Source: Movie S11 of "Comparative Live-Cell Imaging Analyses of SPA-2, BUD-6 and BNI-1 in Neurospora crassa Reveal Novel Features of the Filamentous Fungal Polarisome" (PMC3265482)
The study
The authors compare where three putative polarisome proteins, SPA-2, BUD-6 and the formin BNI-1, are found in living cells of the filamentous fungus Neurospora crassa at many stages of development, and examine gene deletion mutants.

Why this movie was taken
It belongs to the hyphal wounding assays, in which leading hyphae at the colony edge are physically damaged and the septum closest to the severed end is filmed. The strain is a bni-1 deletion complemented with BNI-1-GFP under the ccg-1 promoter. Three stacked panels show the same field: BNI-1-GFP (top), the lipophilic membrane dye FM4-64 (middle; debris in the damaged compartment also stains) and transmitted-light phase contrast (bottom, labelled BF-PHASE). The damaged compartment appears to be on the left (inferred from the frames). The movie is a time course of concatenated z-stacks, so successive frames can differ in focal plane as well as in time. No clock is printed and the frame interval is not stated. Scale bar 5 µm.

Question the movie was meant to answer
How do the distribution of BNI-1-GFP and the shape of the hypha change, if at all, near the septum after injury?

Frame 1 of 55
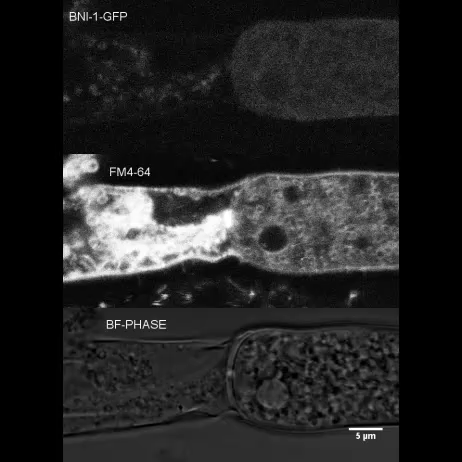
A Neurospora hypha is a turgid tube divided by septa, each with a central pore that normally lets cytoplasm and organelles flow between compartments. When a compartment is severed, Woronin bodies are known to plug the pore rapidly, saving the neighbour, which can later build a new tip beside the septum. BNI-1, a formin, nucleates actin filaments; in growing hyphae these support vesicle delivery to the apex. The experiment asks whether BNI-1 gathers near the septum and the hypha changes shape after injury.

Here the wound has already been sealed off. The surviving compartment keeps dense, granular cytoplasm and a full outline, and its septum bows toward the damaged side, as expected when turgor remains on one side only; in another fungus, bending toward the ruptured cell was read the same way (PMC5656841). The damaged compartment is slack and narrowed beside the septum, its cytoplasm reduced to clumps whose exposed membranes bind FM4-64 heavily. In the living cell the dye marks the plasma membrane and a network of internal membranes around rounded, unstained bodies, probably vacuoles.

BNI-1-GFP is spread through the living cytosol, with no visible enrichment at the septum in this one focal plane, which cannot exclude a small patch above or below it. The faint puncta in the dead compartment match the stained debris and may be dye bleed-through or autofluorescence. No plug can be identified with certainty.

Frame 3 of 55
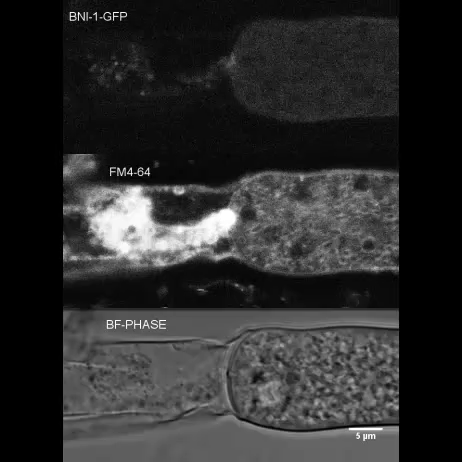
The surviving compartment holds steady behind its sealed septum and has not begun to regrow. Its cross-wall still bows toward the dead side and its outline is full, so turgor is being maintained and the pore must be effectively closed. The large unstained vacuole has left the FM4-64 section but persists as a blurred body in phase contrast, and the fine detail of the dead compartment has changed too. This is best read as a different focal plane rather than vacuole loss.

In this plane, a small patch of BNI-1-GFP-channel signal lies at the middle of the septum, where the pore would be expected. It coincides with a rounded, intensely FM4-64-stained knob pressed against the damaged face, probably membrane and cytoplasm caught at the pore as it plugged. Bleed-through or autofluorescence could therefore explain the patch, and it is not yet evidence of formin recruitment. Inside the living cell, BNI-1 remains diffuse, with no cap on the septal membrane.

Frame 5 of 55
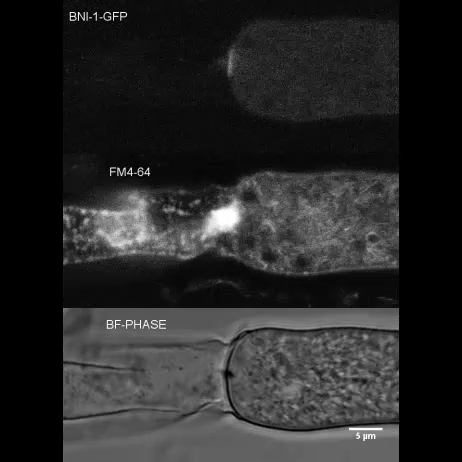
BNI-1 now appears as a thin, curved band on the central part of the septum, on the face bordering the living cytoplasm. This is the first pattern here that looks like formin at the membrane. The band sharpens while puncta in the dead compartment fade in both fluorescence channels, and it follows the cross-wall rather than the rounded FM4-64 knob beside it. That weakens my earlier bleed-through explanation for the septal signal, though the faint haze on the damaged side still fits it. If the band is real, BNI-1 is probably positioned to nucleate actin for wall repair or a future tip. It may already have been there and only now come into focus, so recruitment over time is unproven.

A small, dense spot marks the middle of the septum in phase contrast, probably the plugged pore, but a Woronin body cannot be identified. The septum's bow and the hyphal outline are unchanged, so turgor is holding and no outgrowth has begun.

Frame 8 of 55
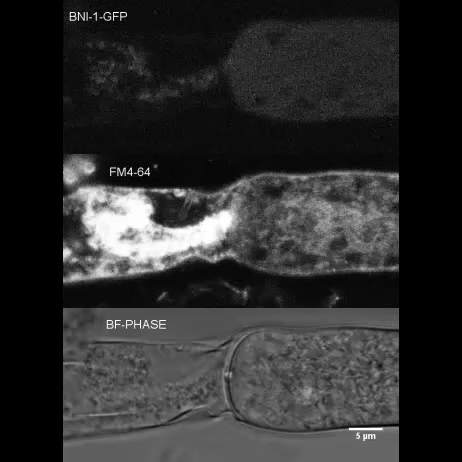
The living compartment still holds its turgor and has not begun to grow out. Its septum bows as before, and FM4-64 still resolves a plasma membrane and internal network, without the heavy staining of the dead side. BNI-1's band stayed at the centre of the septum and then dropped out of view in a single step, just as the debris sharpened and the pore-region spot turned from dark to bright in phase contrast. A shift in focal plane, probably the start of a new stack, explains this better than formin leaving the membrane. If so, BNI-1 occupies a limited patch around the septal centre, near the presumed pore, rather than coating the whole cross-wall.

In this plane the dead cytoplasm forms a continuous, heavily stained strand reaching the septum, probably what was left behind as the pore plugged. Its weak GFP-channel signal follows the same shape, supporting dye bleed-through or autofluorescence. Inside the living cell, BNI-1 stays cytosolic and is excluded from a few dark, rounded areas, probably vacuoles.

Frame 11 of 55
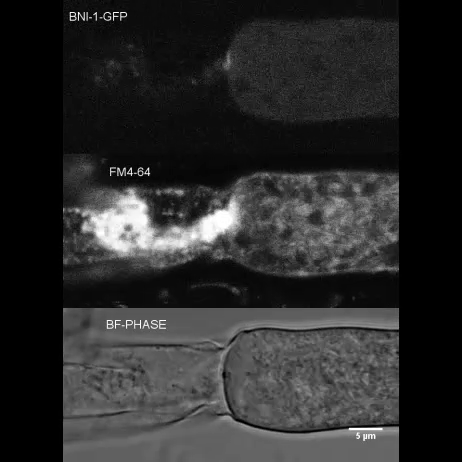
BNI-1 probably holds a small, lasting pool at the centre of the sealed septum. Its short band disappeared in one focal plane and returned in the next, as the pore-region spot turned dark again, then persisted while the living cytosol stayed diffuse. This supports focus rather than formin leaving and returning, and fits a patch confined near the presumed pore.

The FM4-64-stained strand also reached the septum when the band was absent, and the debris signal now fades in the GFP channel while the band remains. Simple dye bleed-through is therefore less likely, although stained membrane abuts the band and the light microscope cannot firmly assign it to the living face. A leftover from septum building is possible but less likely, because in undamaged Neurospora hyphae BNI-1 disappears once a septum is complete (PMC4011870). Recruitment to the wound plug fits better: companion wounding movies of this study show BUD-6 and SPA-2 gathering at the plugged septum before regrowth. Here the band is about as bright as in the first frames, so its arrival was not filmed.

The septum still bows toward the dead side and no outgrowth is visible: turgor holds, without renewed tip growth.

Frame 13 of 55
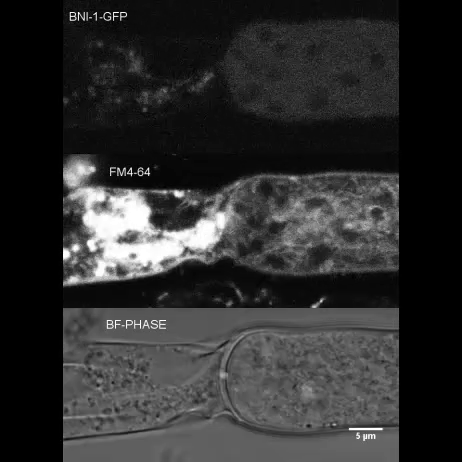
BNI-1 still appears confined to a small patch at the centre of the sealed septum, and the living compartment shows no sign of polarised growth. The band was brightest, and about 3 µm long, just as the debris vanished from the GFP channel. It then dropped out in one step as the debris puncta returned and the pore-region spot turned bright, the same switch seen about five frames earlier. That repeat fits a new pass through the z-stack rather than formin leaving.

An intensely FM4-64-stained piece of membrane touches the septum in this plane without matching BNI-1-GFP signal, further weakening simple bleed-through as the band's cause. Some debris puncta do follow the stained strand, so they probably remain bleed-through or autofluorescence.

Within the living cell, several rounded bodies exclude both BNI-1 and FM4-64, and one has a stained rim, supporting their identity as vacuoles in otherwise formin-filled cytosol. The septum remains bowed toward the dead side, so turgor is holding.

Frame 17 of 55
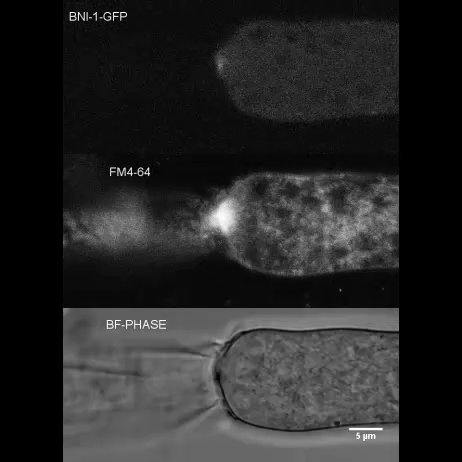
BNI-1 again marks a small patch at the crest of the sealed septum, beside the dark pore-region spot, while the rest of the living cell keeps diffuse formin. The patch appears abruptly as the dead compartment blurs out of focus, so it fits the recurring focus-dependent pool better than sudden recruitment. It overlaps an intensely FM4-64-stained knob, so bleed-through cannot be excluded in this plane, although similarly bright debris earlier gave weaker GFP-channel signal.

The living cytoplasm is still moving: vacuoles and FM4-64-stained membranes rearranged at one step while the dead debris beside them barely changed, so focus alone does not explain it. That contrast supports an active survivor beside inert remains.

The septum now looks more pointed. Compared with earlier passes at a similar depth, its crest stands roughly 1 µm further toward the dead side while its flanks have hardly moved, so neither drift nor focus explains the change well. This is probably the first yielding of the wall to turgor where BNI-1 sits, and the start of an outgrowth.

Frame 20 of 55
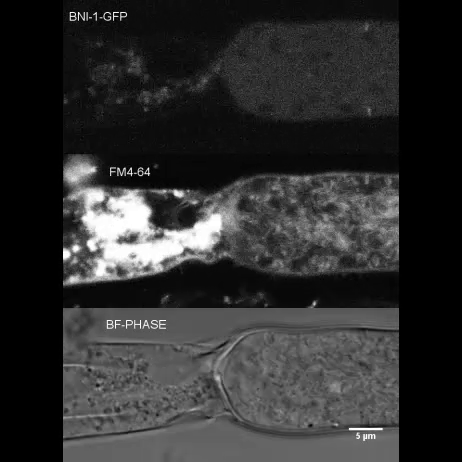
The surviving compartment may be starting to build a second cross-wall behind the sealed one. Two BNI-1-GFP spots now face each other across the cell cortex, about 20 µm back from the old septum; only one of them had been faintly visible at this site just before. A ring around the cell, cut by an optical section, would give such a pair, and in undamaged Neurospora BNI-1 first appears as a cortical band that tightens into a ring at the septation site (PMC4011870). FM4-64 shows no matching bright debris or membrane ingrowth there, so bleed-through is unlikely and constriction has not visibly begun. The ring is still a guess: two separate cortical patches would look the same.

At the old septum, the cell front has become a blunt cone. The crest stands almost 1 µm further out from its flanks than at the start of this step, and in phase contrast a dark dome pushes beyond the cross-wall, so the earlier pointed bulge is growing, probably under turgor at a softened patch of wall. BNI-1's patch is not visible at the crest in either later plane. The last of these brings back the debris and the bright pore spot, so the loss is probably focus.

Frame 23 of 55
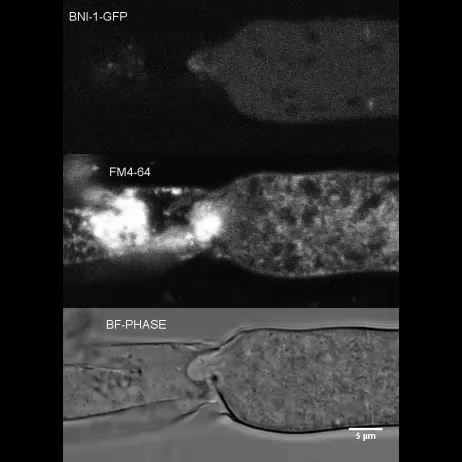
The survivor is now pushing a clear outgrowth into the dead compartment. A smooth, rounded bulge about 4 µm long stands beside the dark pore spot, where the cell front had already become a blunt cone. It was probably larger before the latest focal jump than that plane showed, because the cross-wall had lost its even curve at this site while the neighbouring debris barely changed.

BNI-1-GFP fills the bulge and is strongest toward its tip, as expected if the formin directs actin-based vesicle delivery there while turgor stretches softened wall. Its peak lies off the brightest FM4-64 debris, so bleed-through is an unlikely sole cause. Wall yielding and true tip growth are not yet distinguishable.

Further back, the paired BNI-1 spots have lengthened and moved inward, from about 12.5 to 11 µm apart, although the cell is no narrower. This strengthens the case for a constricting septal ring, but FM4-64 shows no clear ingrowing membrane yet.

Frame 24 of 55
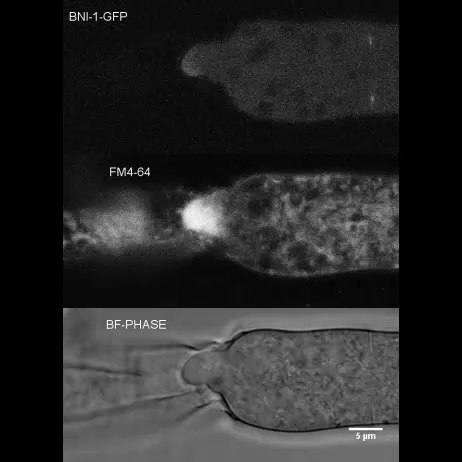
The survivor is advancing on two fronts: its new outgrowth is extending, and a second cross-wall is closing behind it. The paired BNI-1 spots have moved from about 11 to 9 µm apart, while the hypha keeps its full width. Phase contrast now shows a fine line running in from each side wall at the same position, probably new septal wall or membrane behind the leading spots. Together these make a constricting ring much more likely than separate cortical patches, with BNI-1 probably supplying its actin, although FM4-64 still shows no distinct ingrowth.

At the old septum, the rounded outgrowth reaches just under 1 µm further and its neck has filled out, though part of this could come from the focal change that blurred the dead debris. BNI-1 is concentrated toward its apex, consistent with polarised growth. Intense FM4-64 stain now roughly matches the outgrowth's outline; it could be membrane and vesicles gathered inside, or overlying debris, so some bleed-through remains possible.

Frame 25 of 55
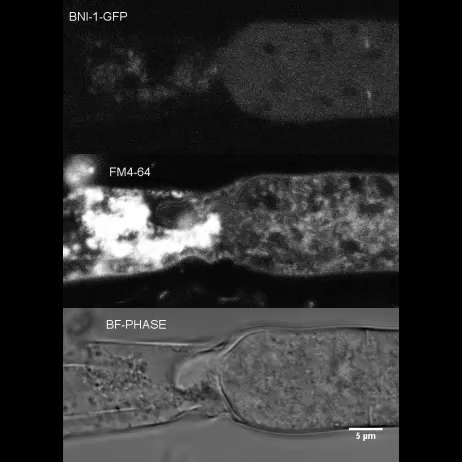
The survivor keeps closing its second cross-wall. The paired BNI-1 spots move from about 9 to 8 µm apart, still at full hyphal width, and phase contrast shows a crisp line running inward from each side wall at the same position. This fits septal wall following a BNI-1-associated ring inward. FM4-64 still resolves no distinct ingrowing membrane.

The outgrowth persists, but its further advance is unproven: its tip sits just under 1 µm further into the dead compartment, while the new septum has shifted about 0.6 µm the same way, so drift explains most of it. BNI-1's apical signal is missing because this plane brings the debris, not the outgrowth, into focus; the weak GFP-channel signal there largely follows the stained strand.

That strand runs beside the outgrowth and into the old septal region, leaving only a faint FM4-64 haze over the outgrowth itself. Blurred debris could therefore have supplied part of the intense stain I earlier considered to be vesicles.

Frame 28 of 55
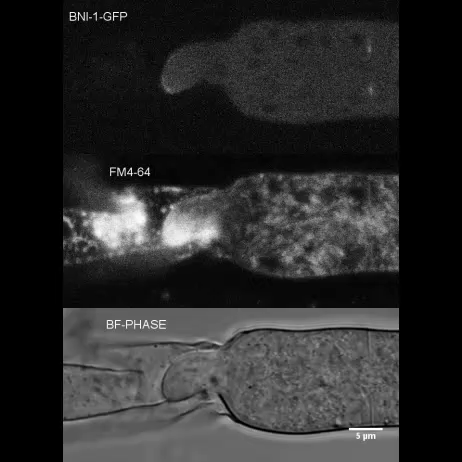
The survivor's outgrowth is now clearly extending into the dead compartment. Its tip lies about 2 µm further out while the new septum moved slightly the other way, so drift, my earlier concern, cannot explain this advance. The last step alone added roughly 0.7 µm in similar focus.

BNI-1-GFP runs without a break from the living cytosol through a broad neck, beside the dark pore spot, into the rounded outgrowth, and is brightest at one side of its apex. That asymmetric crescent is probably where actin-guided vesicles add new wall and membrane, with turgor driving expansion. Bleed-through fits poorly: nearby debris still stains heavily with FM4-64 but shows almost no GFP-channel signal. The FM4-64 in the outgrowth now follows its curved edge and fades toward the neck, suggesting membrane inside it, though overlying debris may contribute.

Behind, the BNI-1 ring has narrowed from about 8 to 6.5 µm, and wall lines still extend inward at its position, so septum building and regrowth proceed together.

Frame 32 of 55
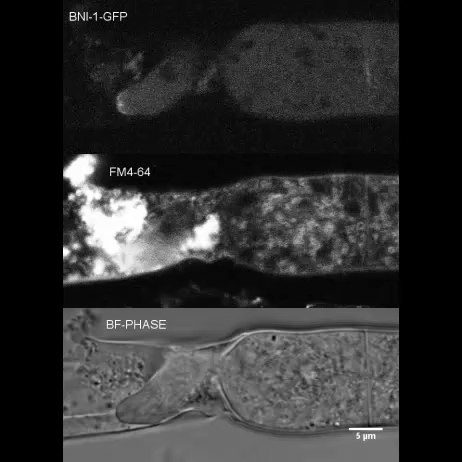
The survivor has turned its rounded outgrowth into a narrower, tube-like hyphal tip. Its apex lies about 7 µm further into the dead compartment, bending toward the old side wall, while the new septum barely shifted. Roughly 2 µm appeared early and 5 µm at the last focal jump, so pace cannot be read. Such focused elongation answers my earlier doubt: this is polarised growth, not just a yielding wall.

BNI-1-GFP now forms a compact cap at the very apex, probably directing actin for vesicle delivery. Just before the jump, in a plane where that apex was blurred, a second BNI-1 crescent about twice as bright as the cytosol marked the outgrowth's opposite shoulder, suggesting that another growth site is being set up. Far brighter FM4-64 debris elsewhere gives weaker GFP-channel signal, so bleed-through is an unlikely sole cause of either. A dark body in the outgrowth excludes both markers, suggesting a vacuole has moved in. The apparent gap behind the outgrowth is probably a neck out of plane.

The BNI-1 septal spots narrowed to about 4 µm apart, then became one bar. FM4-64 finally shows a line there, and phase contrast a wall across the hypha, although an off-centre slice could hide a remaining opening.

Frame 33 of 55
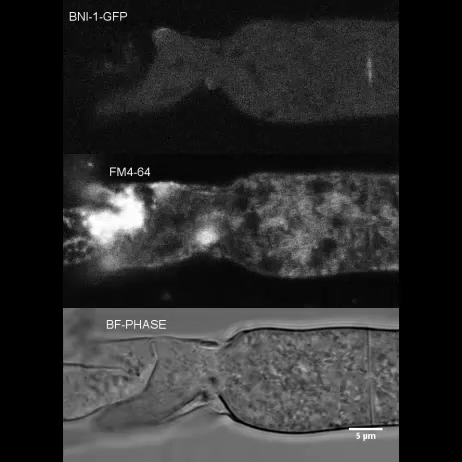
The survivor's regrowth now has two likely growth sites. The shoulder that carried a BNI-1 crescent has become a rounded lobe of BNI-1-filled cytoplasm reaching the opposite old side wall, with formin still brightest at its corner, about 2.5 µm from where the crescent lay. Meanwhile the first tip extends about 3 µm further along the other wall. The lobe is probably becoming a second tip, with BNI-1 directing vesicles there, although this jump also changed focus. FM4-64 also stains that corner, yet far brighter debris gives little GFP-channel signal, so bleed-through alone is unlikely. The first tip is blurred here, so its missing cap does not mean BNI-1 left it.

Cytoplasm now runs unbroken through the neck, confirming that the earlier gap was out of plane. A BNI-1-GFP bump just over 1 µm across stands out from the neck's lower edge, beside the pore spot. It overlaps a bright FM4-64 knob but is brighter in GFP than equally stained debris and reaches past the knob's edge, so it is probably a small protrusion of living cytoplasm, perhaps the start of another outgrowth.

BNI-1's bar on the new septum is sharper and about 4.5 µm long, still mid-hypha. It could be a slice across a narrowed ring, so the phase-contrast cross-wall does not prove full closure.

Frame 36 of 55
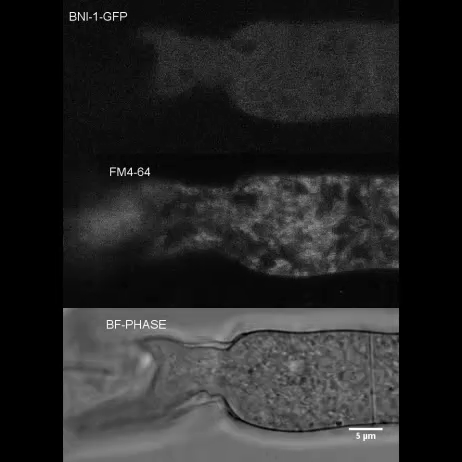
The survivor's second lobe now behaves more like a true second tip. Its corner pushes roughly 1.5-2 µm further along the old side wall and becomes rounded, then more pointed, while the new septum shifts slightly the other way, so drift cannot explain the advance. BNI-1 still marks this corner after the first jump, consistent with formin-guided vesicle delivery there; its later dimming comes as debris and lobe blur together, so focus explains it better than formin leaving. The first tip is still visible as a blurred tube in phase contrast and may be longer, but its end is too poorly defined to measure.

FM4-64-stained internal membranes and dark, unstained bodies, probably vacuoles, extend through the neck into the outgrowth, suggesting that it shares the survivor's organelles as well as cytosol.

BNI-1's septal bar fades and then disappears while the phase-contrast cross-wall stays sharp. A pool confined around the septum's centre would drop out of this plane, but disassembly after wall building is also possible.

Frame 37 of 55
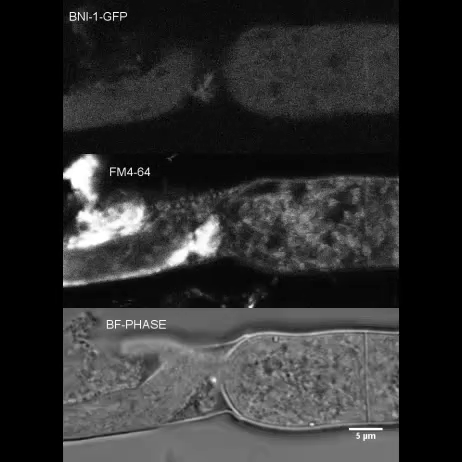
The survivor's first tip has become a true hypha growing inside the dead one. A tube about 5 µm wide, filled with BNI-1-GFP and granular cytoplasm, now runs along the old side wall and out of the field, more than 15 µm beyond the old septum. This plane brings it into focus, so part of that length was probably built earlier, and the jump gives no growth rate. BNI-1 is evenly spread along the shaft; its apical cap, if still present, would lie out of view.

Dead remains flank the tube, and the intense FM4-64 layer against the old wall is probably debris trapped or squeezed by it. That layer gives no matching GFP-channel signal, although the wedge beside the septum does weakly, so it may be bleed-through.

The dark gap in BNI-1-GFP at the neck probably reflects focus again, since membranes still bridge it. The second tip is too blurred to judge. The new cross-wall persists without a clear BNI-1 bar.

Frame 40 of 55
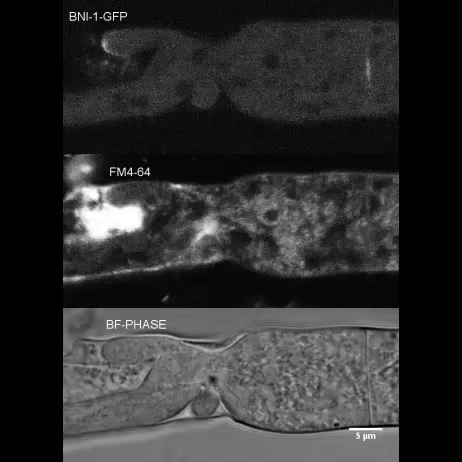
The survivor is now regrowing from a third site while its second tip matures. A smooth lobe filled with BNI-1-GFP has pushed into the wedge of debris between the first hypha and the old septum, just beneath the dark pore spot and close to the small BNI-1 bump seen earlier at the neck's edge. In the first, debris-focused plane it was not visible; it then appeared about 3 µm wide and brightest at its far end, and is now about 4 µm and evenly filled. Some of that sudden appearance is the change of depth, but the lobe is much larger than the earlier bump, so it has probably grown. At its far end BNI-1 is brighter than in equally stained debris, as at the other tips. Whether it branches from the neck or crosses the septum separately is unclear, though the bump's position favours the neck.

The second tip is now confirmed: a tube about 3 µm longer, with an apical BNI-1 crescent that heavily stained debris nearby does not match.

BNI-1's bar on the new septum has returned at about 4 µm, favouring focus over disassembly, and a lasting pool probably around the new pore.

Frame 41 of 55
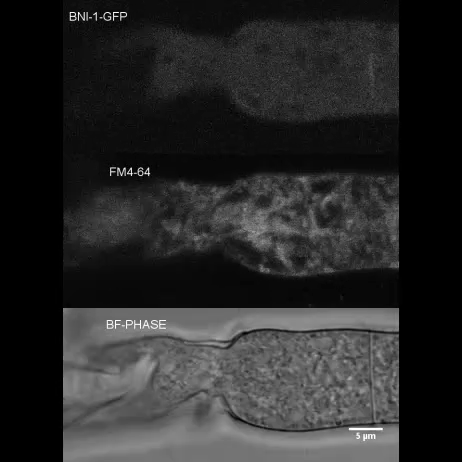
No new growth can be established over this step. The plane has moved to a different depth, where both regrowing tips and the heavily stained debris blur out, so the missing apical BNI-1 crescent does not mean that formin left the second tip. The third lobe remains only as a dark blur beneath the neck in phase contrast, with no clear BNI-1-GFP, which places it at another depth rather than suggesting that it collapsed.

This plane does show how the survivor supplies its regrowth. Granular cytoplasm and diffuse BNI-1 continue through a broad neck, and elongated FM4-64-stained membranes converge on it from the old compartment and reappear beyond it. That supports shared organelles, probably drawn along by cytoplasmic flow toward the tips, though no movement can be followed in one step.

At the new septum, BNI-1's bar is fainter and perhaps longer while the wall stays sharp, as expected from another slice through a persistent central pool, so loss of formin is not shown.

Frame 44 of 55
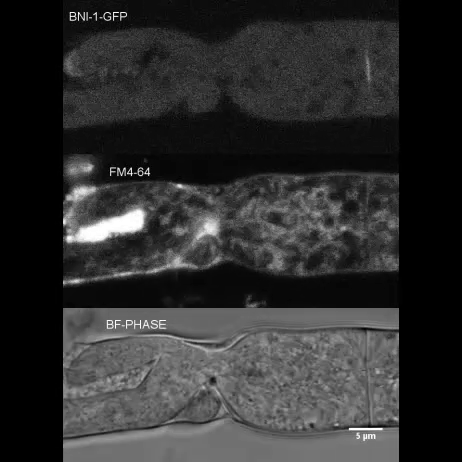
The survivor's three outgrowths are again all in one plane, filling much of the dead compartment. The first remains a hypha of evenly distributed BNI-1-GFP along one old side wall. The second runs along the other, its apex nearly 25 µm beyond the old septum and marked by a BNI-1 crescent, so this tip has kept its polarity. Some stained debris lies nearby, but the saturated FM4-64 wedge trapped between the hyphae gives no comparable GFP signal, making bleed-through an unlikely main cause. The focal jump prevents a growth rate.

The third lobe has not collapsed: about 5 µm wide and filled with diffuse BNI-1, it fits the triangular space between first hypha, old septum and side wall. FM4-64-stained boundaries separate it from its neighbours here, so its connection to the survivor probably lies out of plane. Without a visible BNI-1 cap, its continued growth is uncertain.

At the new septum, BNI-1's central bar vanished with depth, then returned sharply at nearly 5 µm, again supporting a persistent, localised pool.

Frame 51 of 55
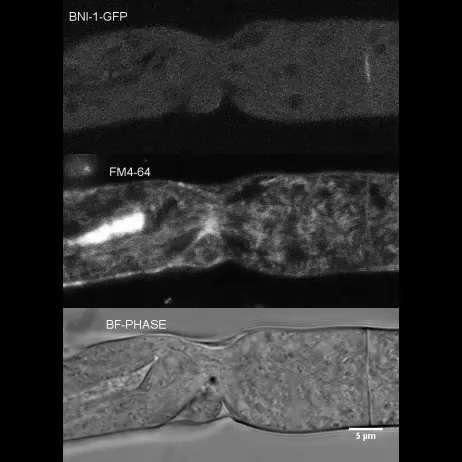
The survivor's second tip has now grown out of the field, leaving two hyphae side by side in the dead compartment. Its BNI-1 crescent disappeared at a focal jump, but it was still absent when the nearby debris came back into sharp focus, while BNI-1-filled cytoplasm reached the field edge. That favours advance over formin loss. Only about 1 µm of growth was needed, so no rate can be read.

The third lobe stays about 5 µm wide, without a BNI-1 cap. Probably it has stalled, boxed in by the first hypha, old septum and side wall. The hyphae may also be squeezing the stained debris, whose blunt wedge looks thinner, though focus contributes.

FM4-64-stained membranes and elongated dark bodies, probably vacuoles, line up along the axis through the neck, consistent with flow toward the tips.

BNI-1's septal bar faded with depth and returned at about 5 µm. This cross-wall is nearly straight, unlike the old one after wounding, so pressure is probably similar on both sides.

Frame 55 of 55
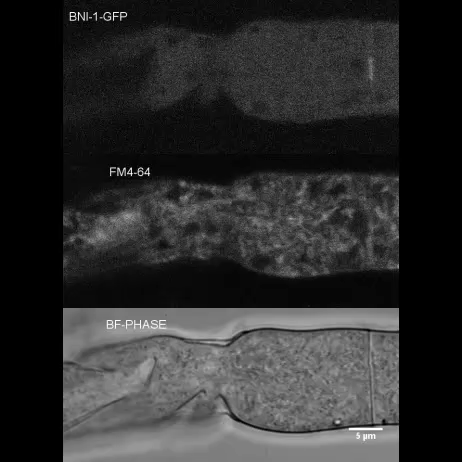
The survivor ends the movie as a living cell feeding several outgrowths, with no new tip advance measurable here. The plane moves steadily in depth, so the hyphae's fading BNI-1 and the dimming debris wedge reflect focus, not loss.

This depth shows the two hyphae joining in one trunk that continues through a broad neck, sharing BNI-1-filled cytosol and FM4-64-stained membranes. In phase contrast, a gap of about 2 µm now separates the third lobe's wall from the old septal edge, and faint BNI-1 extends into it. That is probably the lobe's hidden connection, favouring a branch from the neck over a separate septal crossing.

At the new septum, BNI-1's bar keeps nearly the same length through these planes, just under 4 µm at half its brightness. In one middle plane it splits into two maxima about 2.5 µm apart, with the signal between them falling to about half, while the planes on either side show a more continuous bar. A collar around a central gap would look like this, so BNI-1 probably remains on the inner part of the septum around its presumed pore. In undamaged Neurospora the formin ring likewise ends on the innermost third of the septum, but then disappears (PMC4011870). The nearly straight wall suggests balanced pressure.

